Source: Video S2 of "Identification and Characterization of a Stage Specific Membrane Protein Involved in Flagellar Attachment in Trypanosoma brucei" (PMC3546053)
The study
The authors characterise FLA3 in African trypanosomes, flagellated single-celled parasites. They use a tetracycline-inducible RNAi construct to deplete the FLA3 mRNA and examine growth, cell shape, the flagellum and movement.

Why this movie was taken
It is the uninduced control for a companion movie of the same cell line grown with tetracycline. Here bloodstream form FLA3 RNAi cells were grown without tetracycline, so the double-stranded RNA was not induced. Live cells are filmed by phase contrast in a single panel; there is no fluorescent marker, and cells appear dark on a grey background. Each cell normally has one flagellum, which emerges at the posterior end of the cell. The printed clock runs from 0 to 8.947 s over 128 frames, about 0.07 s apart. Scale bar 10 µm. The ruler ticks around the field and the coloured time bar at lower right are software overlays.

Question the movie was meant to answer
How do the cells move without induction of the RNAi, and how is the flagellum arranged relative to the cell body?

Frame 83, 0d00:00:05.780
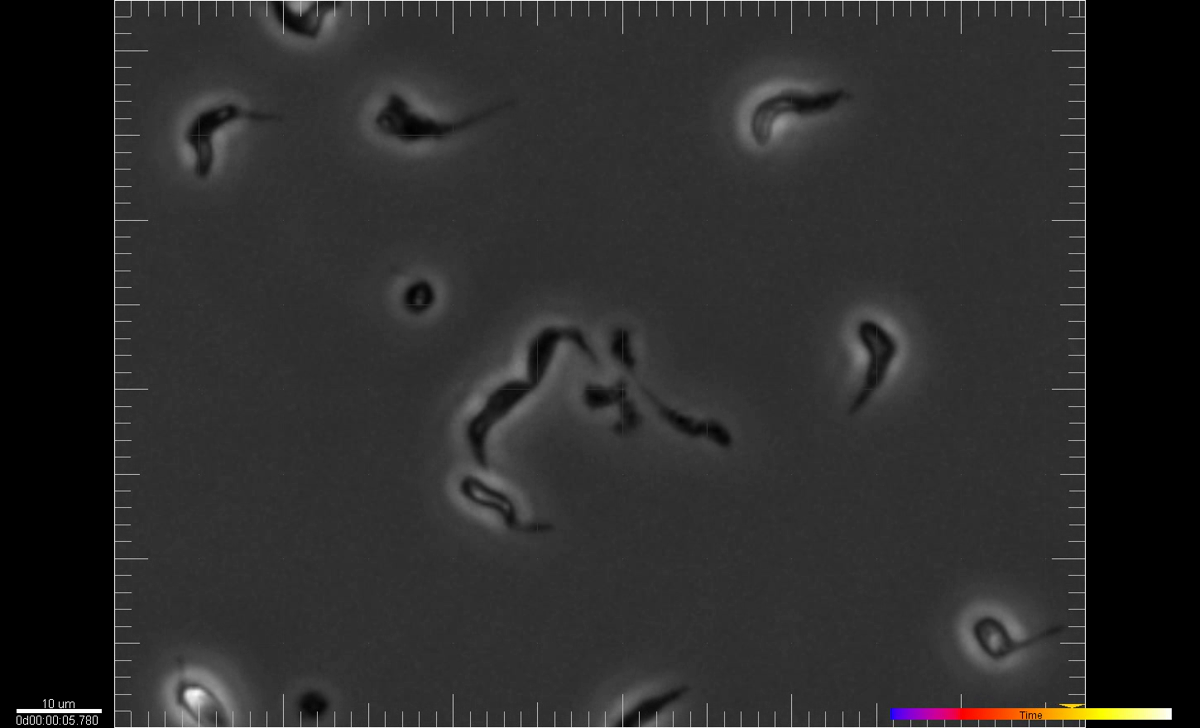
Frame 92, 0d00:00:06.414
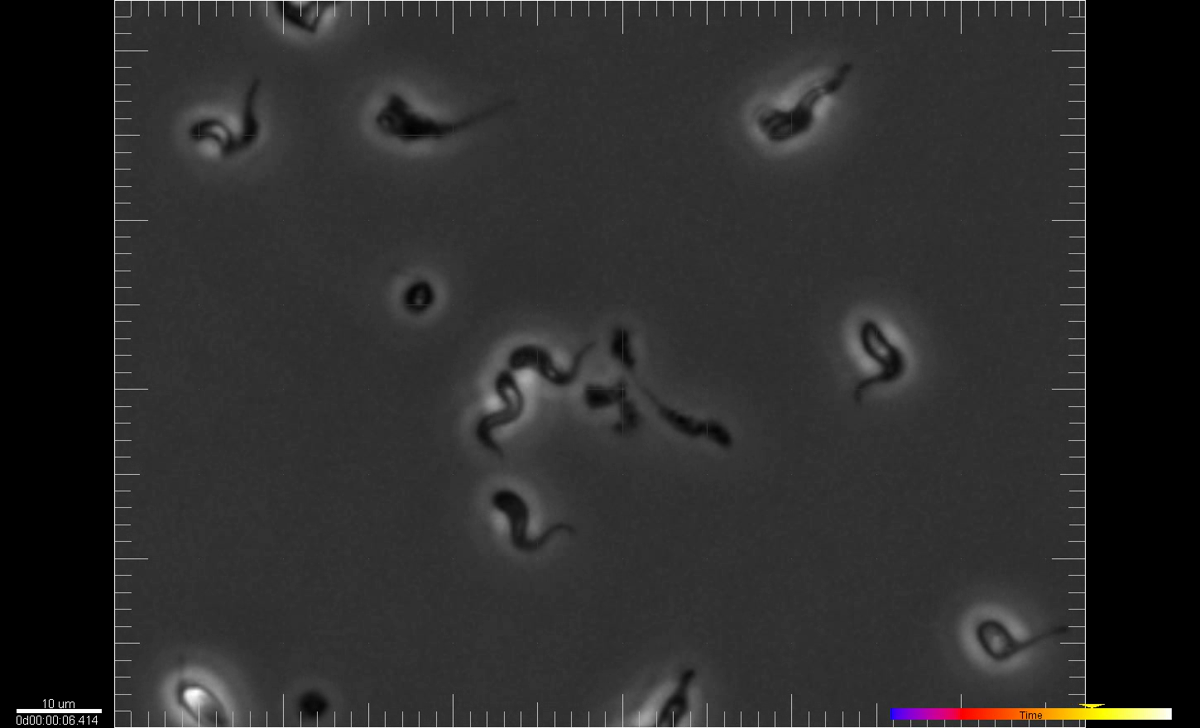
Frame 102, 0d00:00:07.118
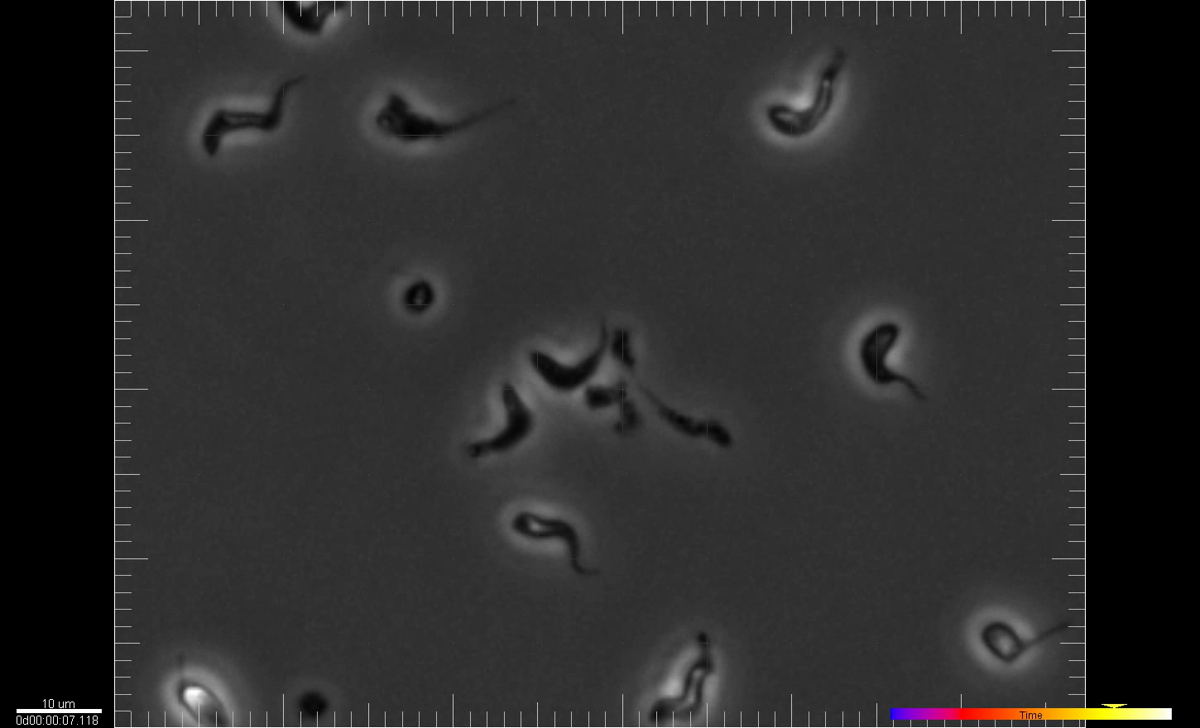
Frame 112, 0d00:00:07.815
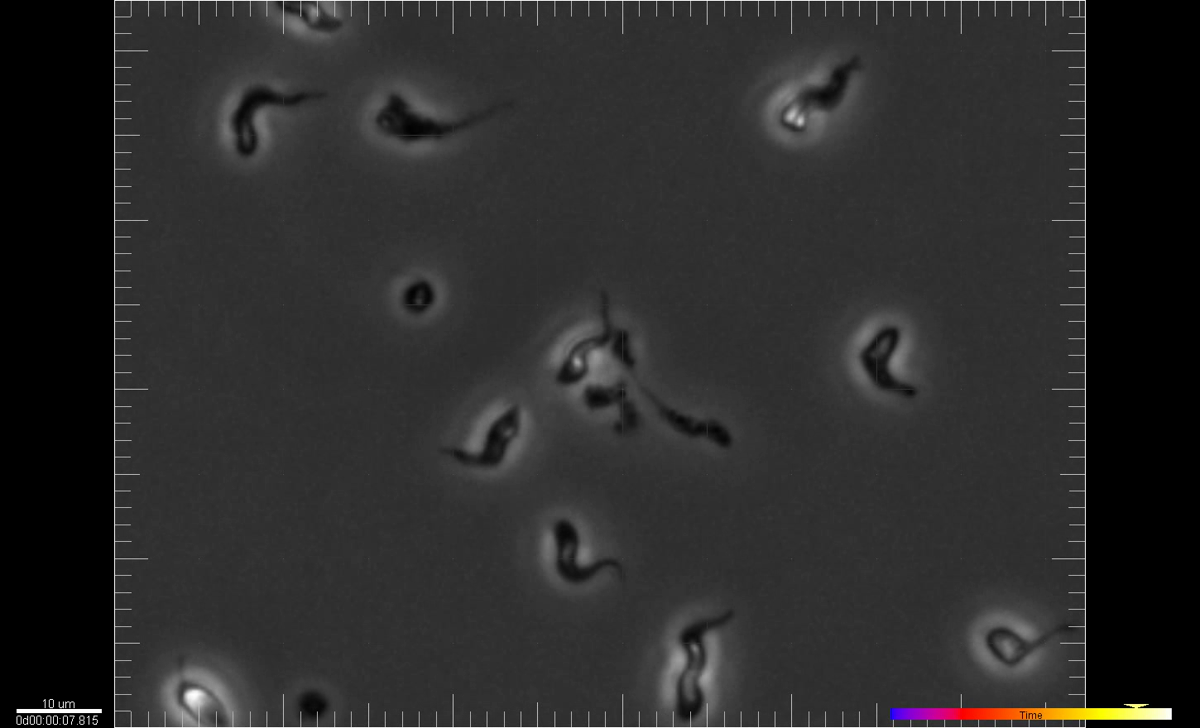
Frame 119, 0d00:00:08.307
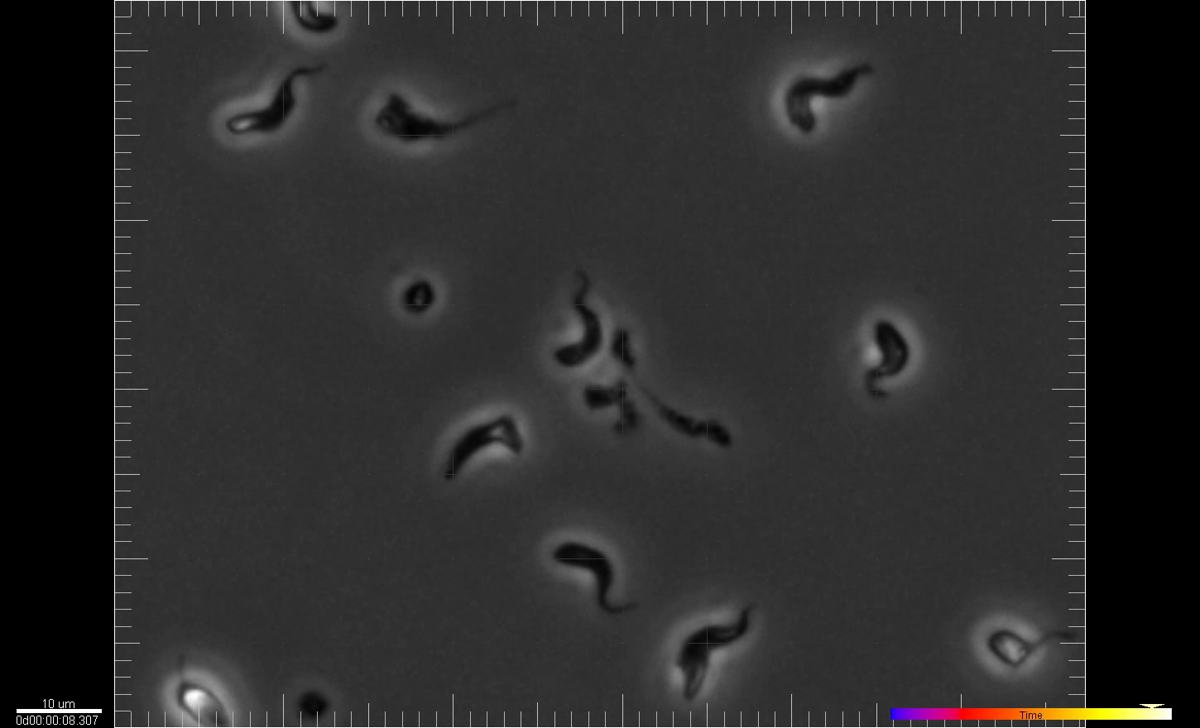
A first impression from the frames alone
The daughters part within about 0.2 s, right after both bodies fold tightly and re-extend together. In the frames, a pair joined at narrow blunt ends for more than 6 s folds into two tight S shapes (frames 91-92), opens into one long thin arc with a very fine link (frame 95), and shows a gap between blunt ends by frame 98. The gap then widens and the cells bend separately. It is known that bloodstream trypanosomes end division joined posterior to posterior and that motility is linked to successful division. My inference is that the last tether fails during one coordinated fold-and-extend stroke rather than under steady pulling, so peak load may matter more than average thrust. A control movie of motility has probably caught the end of abscission by chance. An entangled pair slipping apart remains possible.

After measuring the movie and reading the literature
Swimming parasite twins part without record stretch
One pair of trypanosomes joined tail to tail lost its last visible link within about 0.07 s, while stretched less than at several earlier moments when it stayed joined; why it parted is untested.

What cannot be tested comes first: there is one parting, no membrane or nuclear marker, 14 frames per second and no manipulation of force. Cause and mechanism are therefore untested.

A control movie of bloodstream trypanosomes shows two cells joined at their narrow posterior ends, flagella pointing away from each other. They beat for 6.6 s and come apart. The event is real in 1 of 1 joined pair: no repeated frames, drift at most 0.1 px, continuous junction in earlier frames, including folded ones.

At frames 90-93 both bodies fold; at 94-96 they open into an arc with the ends still close. Between 96 and 97 the visible link is lost: seed points inside the ends go from 1.3 to 2.4 µm, then 4.0. Grey level alone is a poor clock, since joined frame 53 was as bright as separated ones. The gap then varies between 2 and 4 µm until frame 108 and later exceeds 5 µm. No thread is detected, but a thinner one could persist.

The reader inferred failure at peak load in one fold-and-extend stroke. The sequence is there. Peak extension is not: the pair measured 17.8-18.3 µm before parting but 20.2 and 20.3 µm at frames 29 and 57, a difference larger than the reading error of about 0.8 µm; other earlier maxima are too close to count. Opening speed partly favours the reader: by mask, 92-94 ties with 25-27 as the fastest two-frame opening, although 26-29 opened further over three frames without parting. Torsion cannot be read, and length is only a proxy for force. The upper flagellar tip overlaps the immobile cluster at 95-99, so an anchor may have helped.

The best explanation is ordinary: the end of cell division on a bridge already narrow when filming began. That these are daughters is inferred from geometry. The source text says only that attachment and motility were normal, and Figures 4-7 and S5 do not show the event. PMC4159584 describes the posterior-joined bridge stage, live twisting and abscission; PMC1579245 reports that daughters rotate and that agitation rescues separation in paralysed procyclic mutants. In Video S1 a joined pair of induced cells stayed together in all 71 frames viewed, but that is a different condition.

What remains as new is small: in this pair, stretch alone did not set the moment of parting.

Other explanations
1. This fold-and-open stroke triggered rupture (bending, torsion or speed rather than stretch): about 20%. For: separation follows within 4-7 frames and the opening is among the fastest. Against: n=1; 26-29 opened further without parting.
2. The upper daughter's flagellar tip anchors on the immobile cluster: about 20% as a contributor to either of the above. For: overlap in projection at 95-99. Against: it neared the object at 61-68 without parting and moves past by 102; adhesion not shown.
3. Two unrelated cells entangled: about 5%. Against: fixed narrow-end junction through 6.6 s. No marker excludes it.
4. A thread below resolution persisted after 97: about 10%, compatible with the main explanation except for timing. For: gap stays at 2-4 µm for 0.8 s. Against: no dark thread, later over 5 µm.
5. Focus or halo artefact: cannot explain the later movement apart, but prevents dating bridge thinning (frame 53).

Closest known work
Nearest, PMC4159584 (opened): bloodstream cells end division joined posterior to posterior by a cytoplasmic bridge, seen live with frequent twisting, then abscission; delayed-abscission doublets too. Same stage and geometry. Left as new: only the frame-level length and gap record of one parting; its movies were not viewed.
PMC1579245 (opened): daughters rotate against each other, flagellar force appears required for final separation, agitation rescues paralysed procyclic mutants. Same principle; no single-event timing in the passages read.
PMC4180810 (opened): propulsion force nearly doubled in two-flagellum cells; no rupture found.
PMC9730121 (opened): mechanical versus regulated abscission, animal cells and Dictyostelium.
PMC8797261 (opened): 10 min intervals, too slow.
PMC6002391 (opened): no useful passage found.

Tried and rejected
Segmentation failed twice; the third version follows the pair to frame 94, drops flagellar tips, then keeps only the lower cell, so lengths were also read by hand, with up to about 0.8 µm error. Junction brightness as a rupture clock was rejected (frame 53). Gradual weakening as a favoured mechanism was dropped: no steady brightness trend. The claim that the final opening was unremarkable was narrowed after a check. Duplicates and drift excluded.

